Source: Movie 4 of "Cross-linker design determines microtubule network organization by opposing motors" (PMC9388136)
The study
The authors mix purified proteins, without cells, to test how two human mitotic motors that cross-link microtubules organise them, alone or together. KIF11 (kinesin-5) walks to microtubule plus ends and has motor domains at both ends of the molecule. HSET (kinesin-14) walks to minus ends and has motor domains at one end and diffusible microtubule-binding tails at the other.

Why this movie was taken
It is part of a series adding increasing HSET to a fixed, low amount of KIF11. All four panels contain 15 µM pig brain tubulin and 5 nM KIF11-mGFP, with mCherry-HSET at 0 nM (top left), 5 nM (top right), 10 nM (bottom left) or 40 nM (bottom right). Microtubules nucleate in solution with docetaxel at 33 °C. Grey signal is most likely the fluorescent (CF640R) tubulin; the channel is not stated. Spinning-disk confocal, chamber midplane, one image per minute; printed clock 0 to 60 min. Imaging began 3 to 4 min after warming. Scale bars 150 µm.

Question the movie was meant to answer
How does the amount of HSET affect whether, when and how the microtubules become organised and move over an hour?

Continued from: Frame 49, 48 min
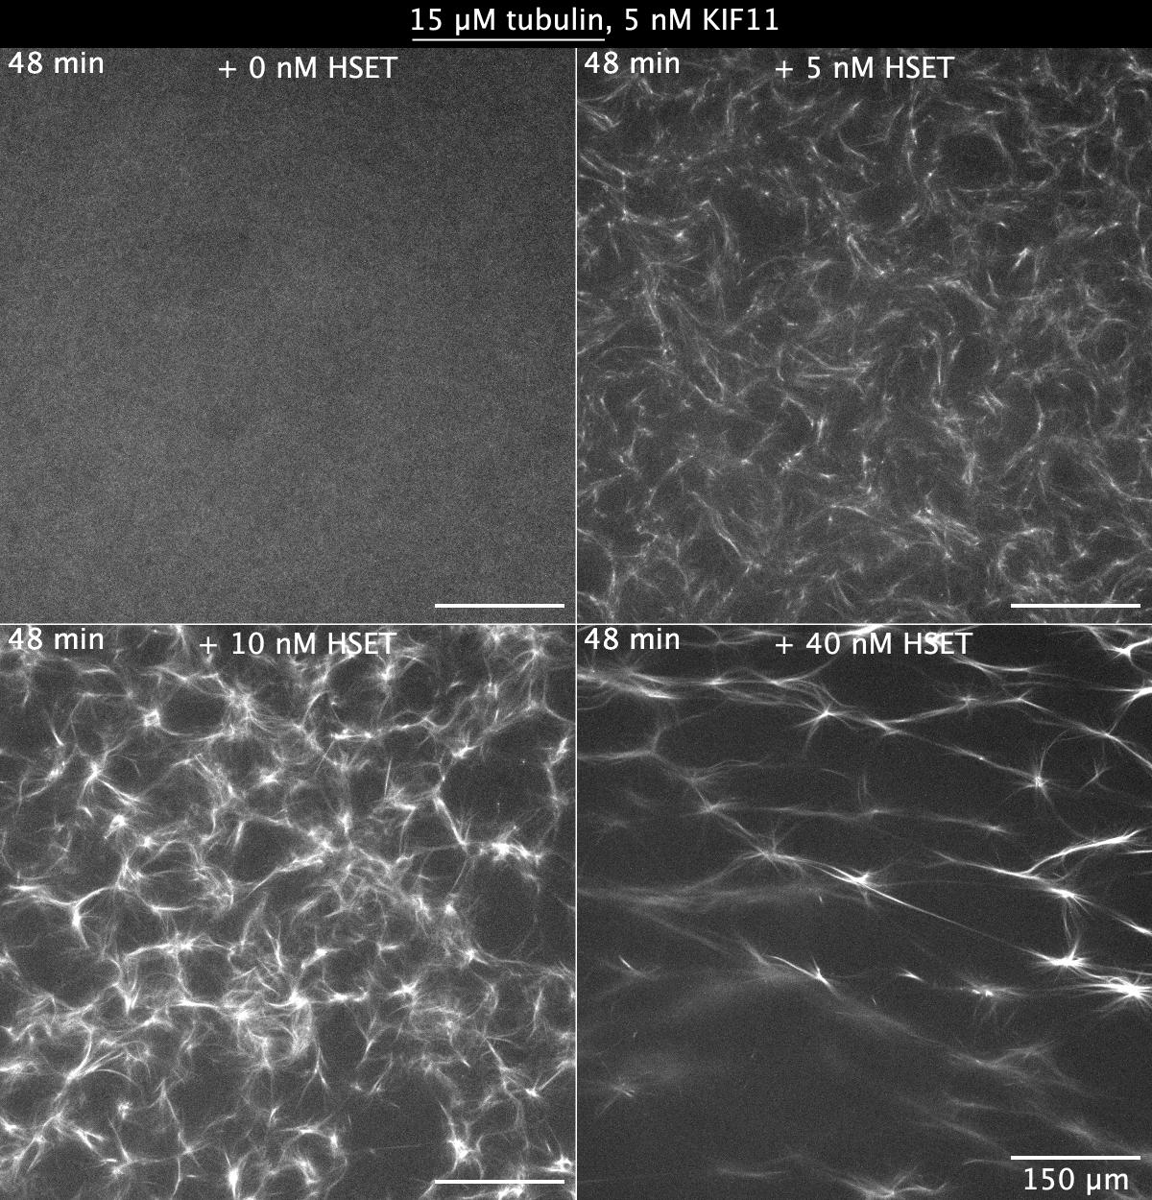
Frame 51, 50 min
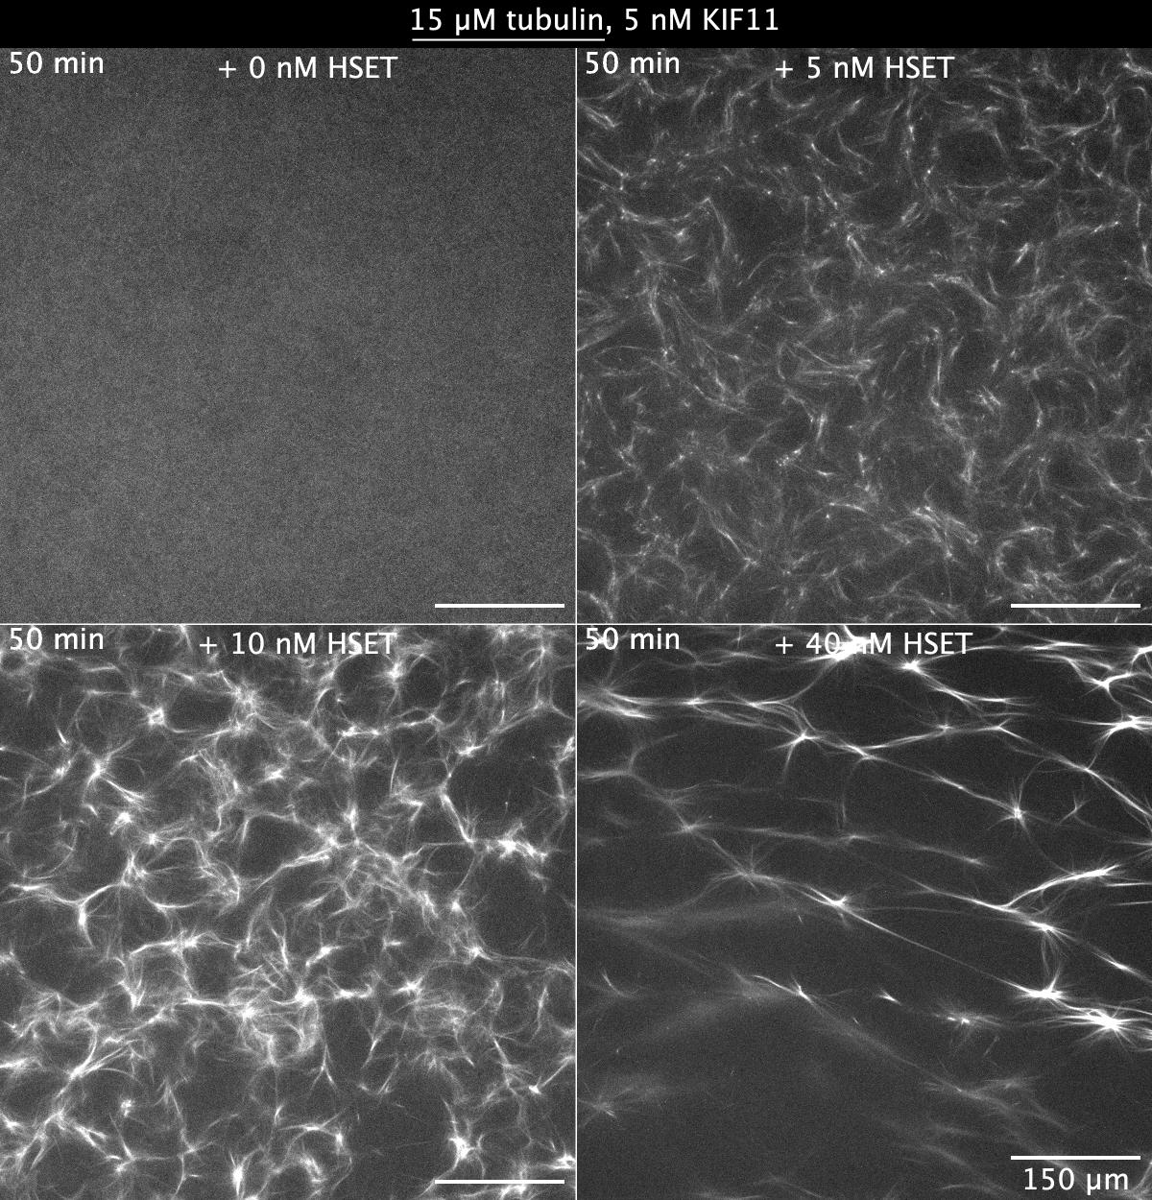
At 40 nM HSET, extension of the linked microtubule bundles falls to its slowest pace so far but does not stop, while transport of the whole array continues steadily. Junctions spread along the bundles separate by only about 0.5–0.8% per minute, and the thin bundle between asters, still the most extensible part, lengthens by about 2% in 2 min. Fewer antiparallel overlaps may remain, the two motors may be closer to balance, or ATP may be running low; polarity is unlabelled.

Junctions move 30–45 µm, farthest toward one end of the extension axis, so bundles keep tilting. Rows of asters also draw together across the bundles by about 1–2% in 2 min, a renewed compression. The motion is mainly shear and translation, which pulling beyond the field or flow could impose without local sliding. Bright asters and bundles entering behind the array show that organised network extends outside the field, making pulling plausible but not excluding flow.

At 10 nM, meshes persist and nodes drift together by about 7 µm. The 5 nM mesh shows no measurable large-scale strain, and KIF11 alone remains featureless.

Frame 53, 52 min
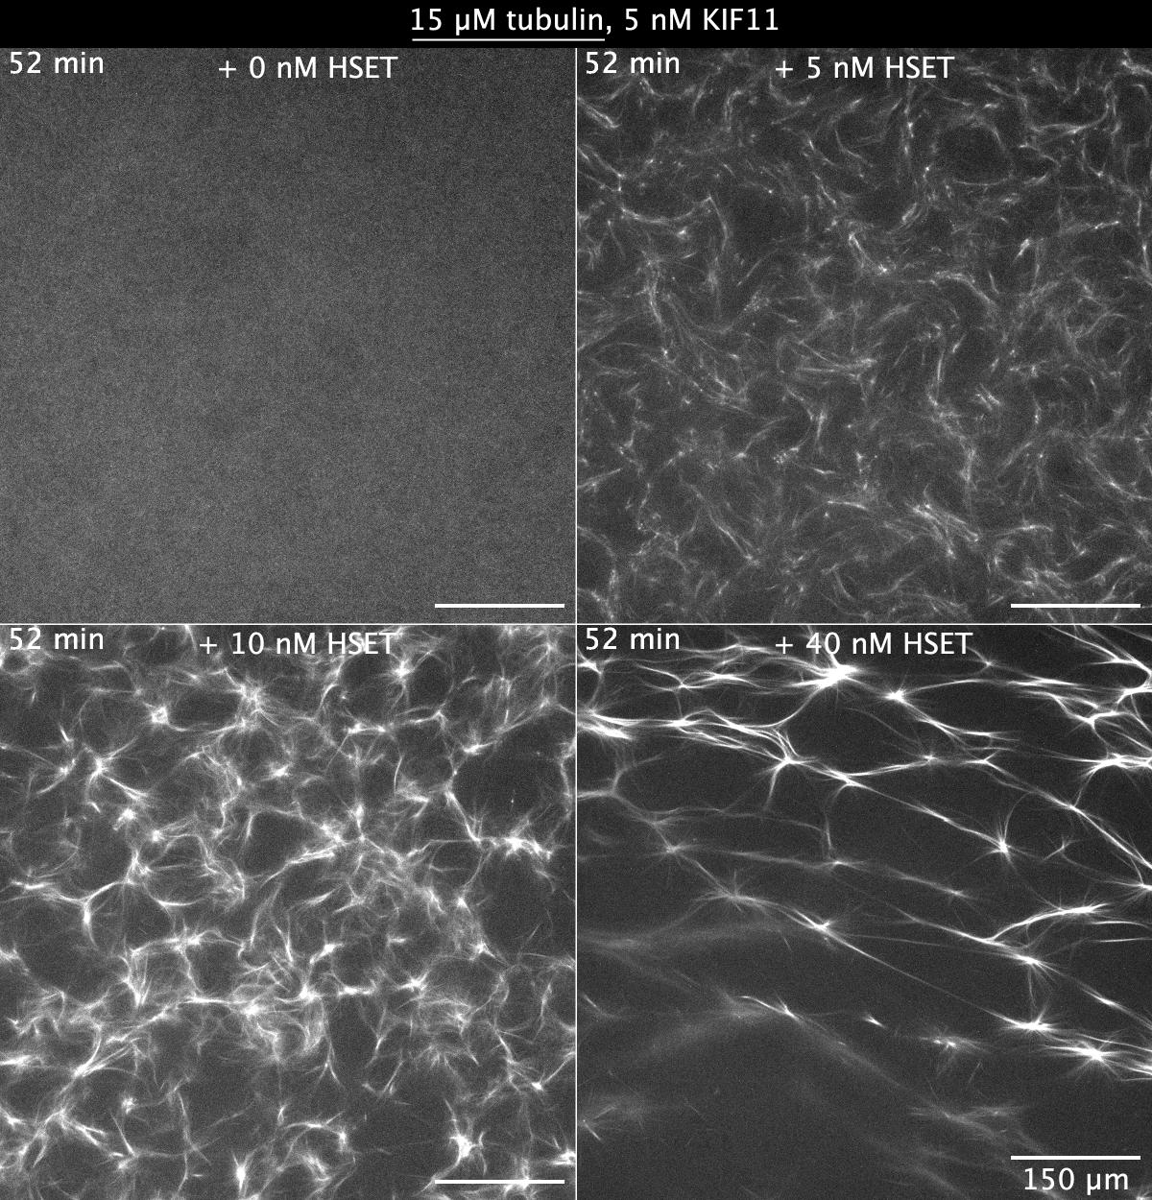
At 40 nM HSET, the microtubule network is carried along as one linked body while it still deforms slowly. Most junctions travel about 30–43 µm together in 2 min, at an even pace. That is up to roughly 0.35 µm/s, whereas KIF11 slides antiparallel microtubules at about 0.03 µm/s (PMC10987665) and HSET–tubulin clusters move at about 0.15 µm/s (PMC6037785). Direct stepping cannot explain this speed, so it needs many sliding units adding up outside the field, or solution flow.

Internal spacing also changes: the thin bundle between asters lengthens by about 3%, other bundles by about 2%, and the array shortens across its bundles by about 1.5% per minute, although one pair of junctions 380 µm apart keeps its distance. Cross-links therefore keep junctions connected but must slip or reform within bundles. Compression across the array could mean junctions are still being pulled together, that resistance ahead crowds the rows, or that the carrying flow is uneven.

Behind the array, a large bright aster with many arms is now well inside the field.

At 10 nM, meshes hold and nodes drift together by about 6 µm. The 5 nM mesh shows no large-scale strain, and KIF11 alone remains featureless.

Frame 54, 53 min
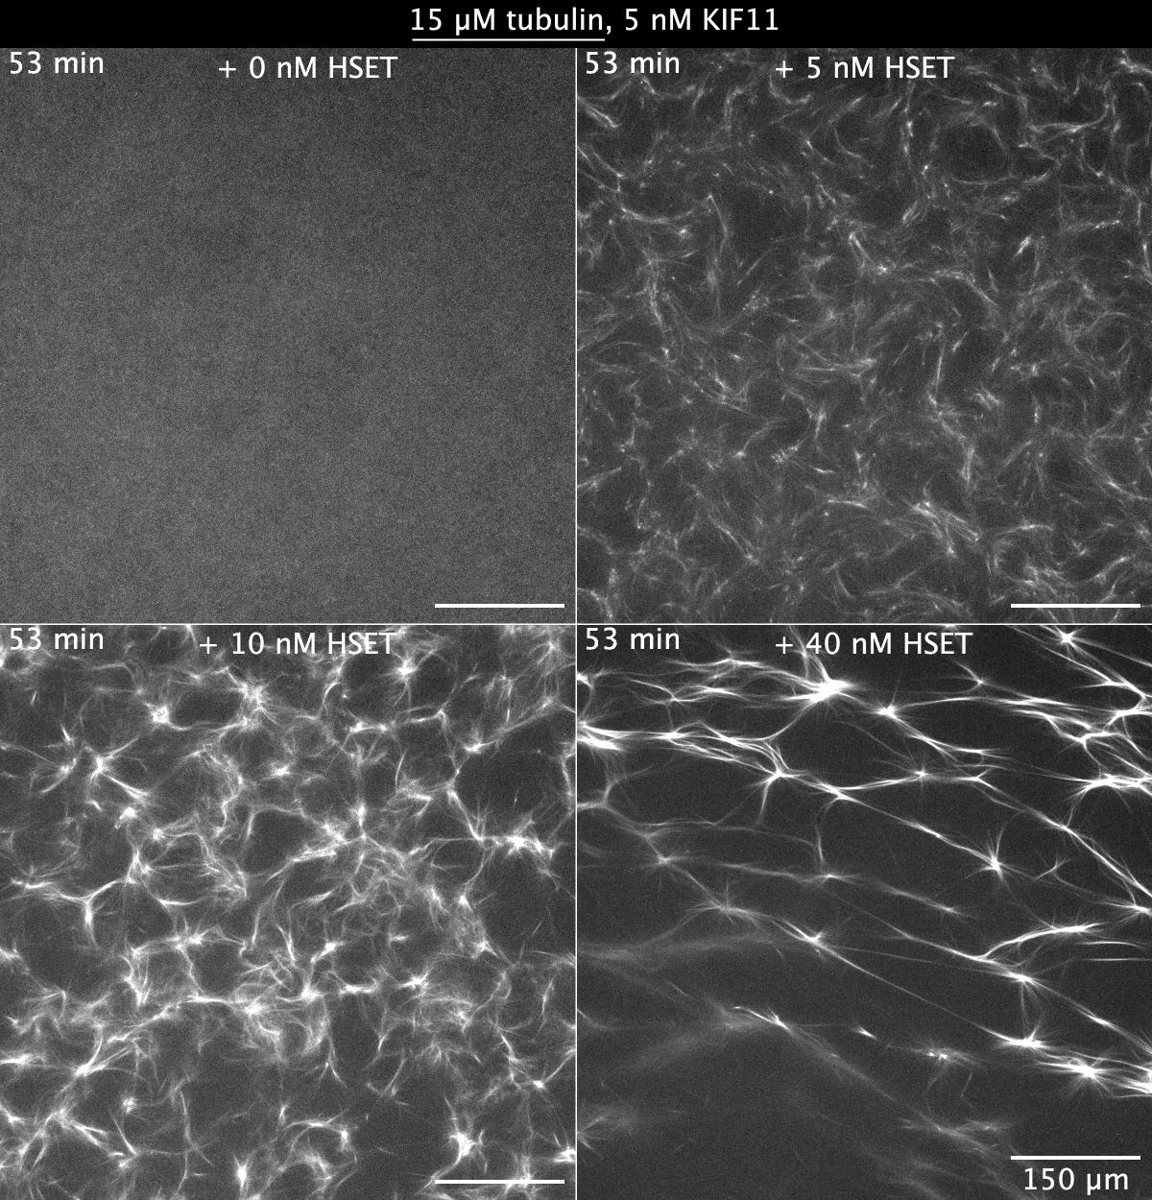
At 40 nM HSET, transport dominates over deformation, but the cross-linked microtubule network still lengthens along its bundles and shortens across them as it is carried. Junctions move about 16–23 µm in 1 min, at or slightly above the previous pace and still faster than single-motor stepping. Movement is greatest toward one end of the extension axis, so the thin bundle between asters tilts by about half a degree. It also lengthens by roughly 1%, while the array as a whole extends by about 0.8% and shortens across by about 1.5%. Cross-links therefore keep junctions joined while bundles slip slowly and the array shears or rotates. Residual sliding, pulling from outside the field or a stretching flow would all produce this. The lowest row of junctions again lags some nearby ones by several micrometres, which is how the compression appears.

Another aster with radiating arms enters behind the array, confirming that organised network extends beyond the field. At 10 nM, meshes hold and nodes shift only a few micrometres; the 5 nM mesh and KIF11-only sample are unchanged over this minute.

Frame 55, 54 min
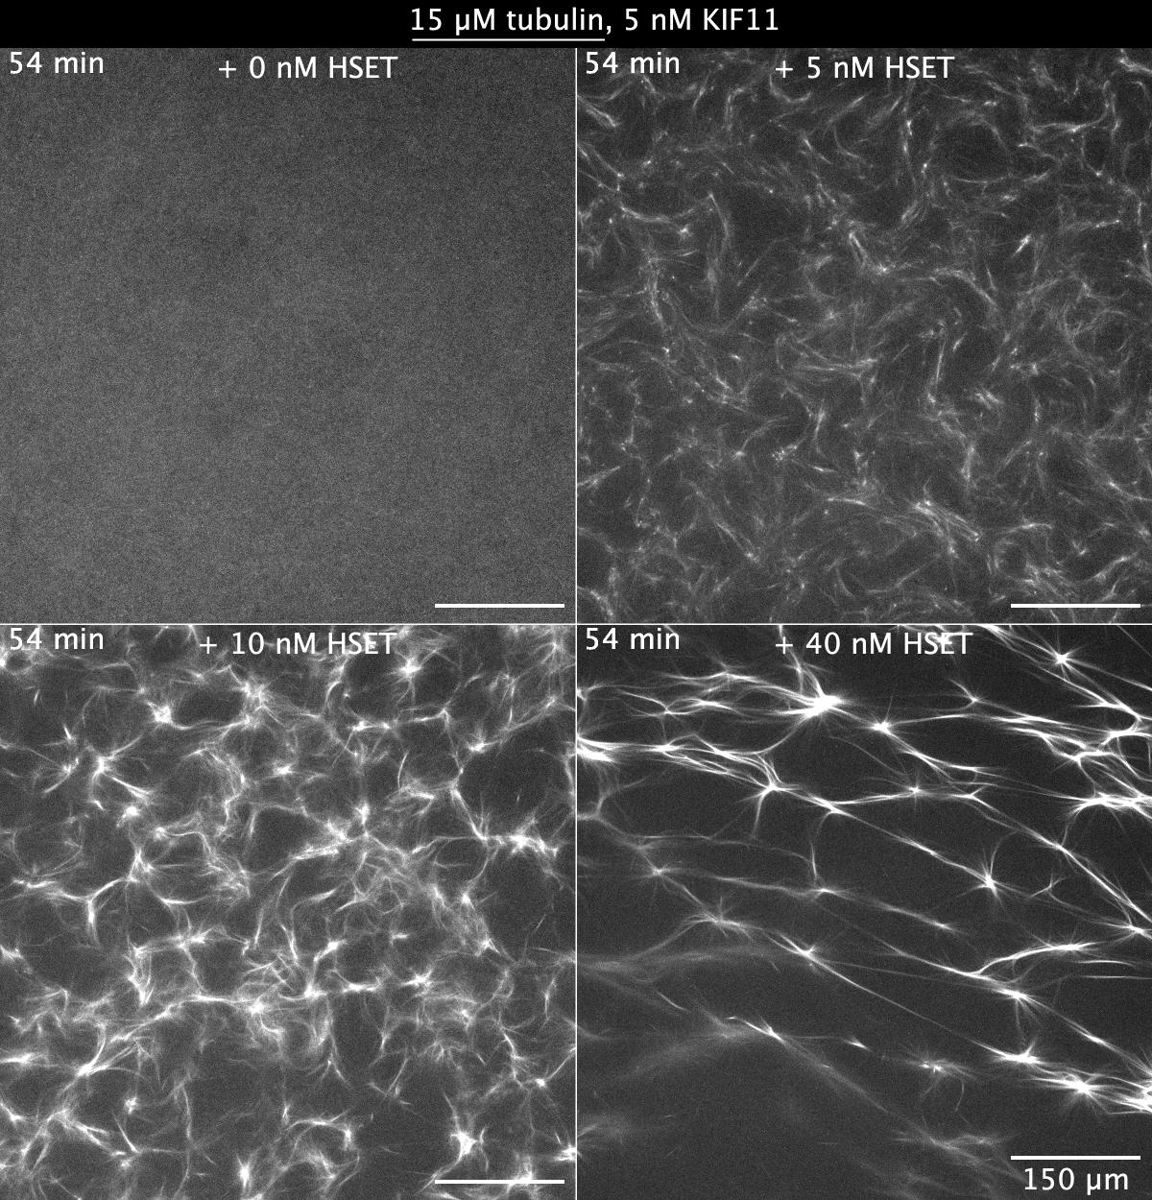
At 40 nM HSET, the linked microtubule network is still being carried along as a whole, and it is mildly compressed along its travel direction while extending along its bundles. Leading rows near the blurred region advance about 15–18 µm in 1 min, whereas several asters behind them advance 20–25 µm, closing gaps of 200–400 µm by a few micrometres, about 1.4% over the array. Microtubules ahead may resist the motion, so rows crowd behind them, or junctions may still pull together; uneven flow would look similar.

Bundles along the extension axis lengthen at the same time. The thin bundle between asters and several other long bundles each gain about 1–1.5%, and the array tilts by about half a degree. Extension of roughly 0.8% is thus about half the compression, the reverse of the balance half an hour ago, so crowding across the bundles may now contribute more to the stretch. Junctions stay connected while they pivot, so cross-links within bundles must slip or reform; residual antiparallel sliding remains possible.

At 10 nM, the meshes hold with barely any shift; the 5 nM mesh and KIF11-only sample are unchanged over this minute.

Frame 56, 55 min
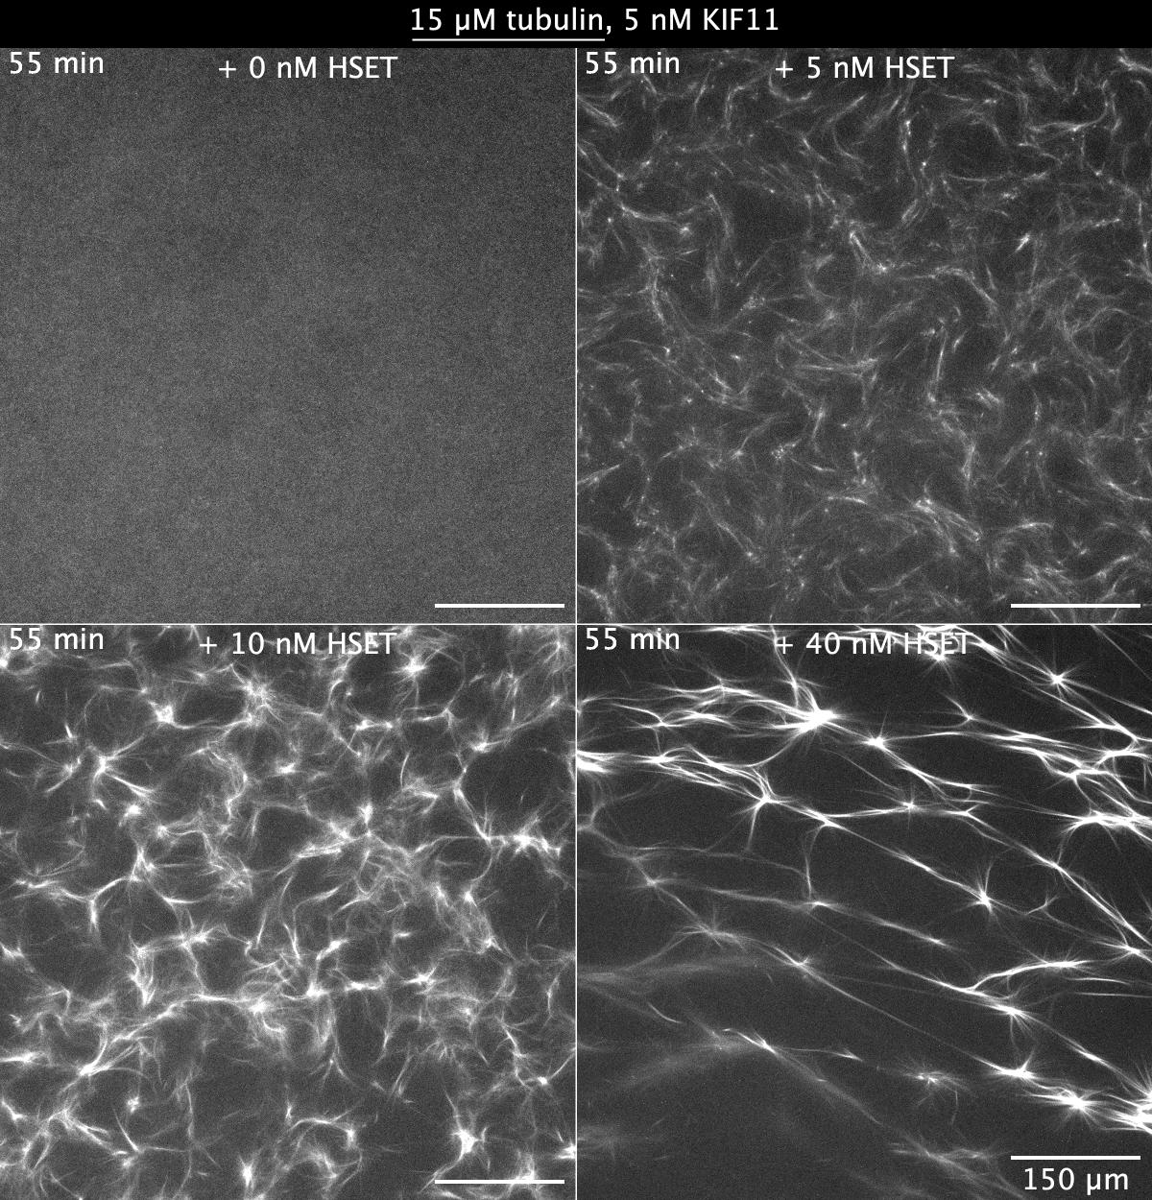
At 40 nM HSET, the linked microtubule network is still carried along while it shortens across its bundles and lengthens along them. Junctions at the faster end of the extension axis advance about 20–25 µm in 1 min, against about 13–18 µm at the other end, so the array keeps rotating by about half a degree. Asters and junctions on both sides of the bundles draw together by about 1% across the array, most strongly at the fast end, where a trailing aster and a bundle junction gain on the leading row. Compression is therefore general but uneven. Junctions pulling together, resistance ahead of the array or uneven flow could each produce it.

The thin bundle between asters and other long bundles lengthen by about 1–1.5%, and the whole array by about 0.8%, so slow sliding or slipping persists while junctions stay linked. Junctions at the slow end also blur, probably because the network tilts or sinks out of the midplane while staying connected. The blurred bundles ahead move the same way, so they drag on the network at most, rather than anchoring it.

At 10 nM, meshes hold; the 5 nM mesh and KIF11-only sample are unchanged over this minute.

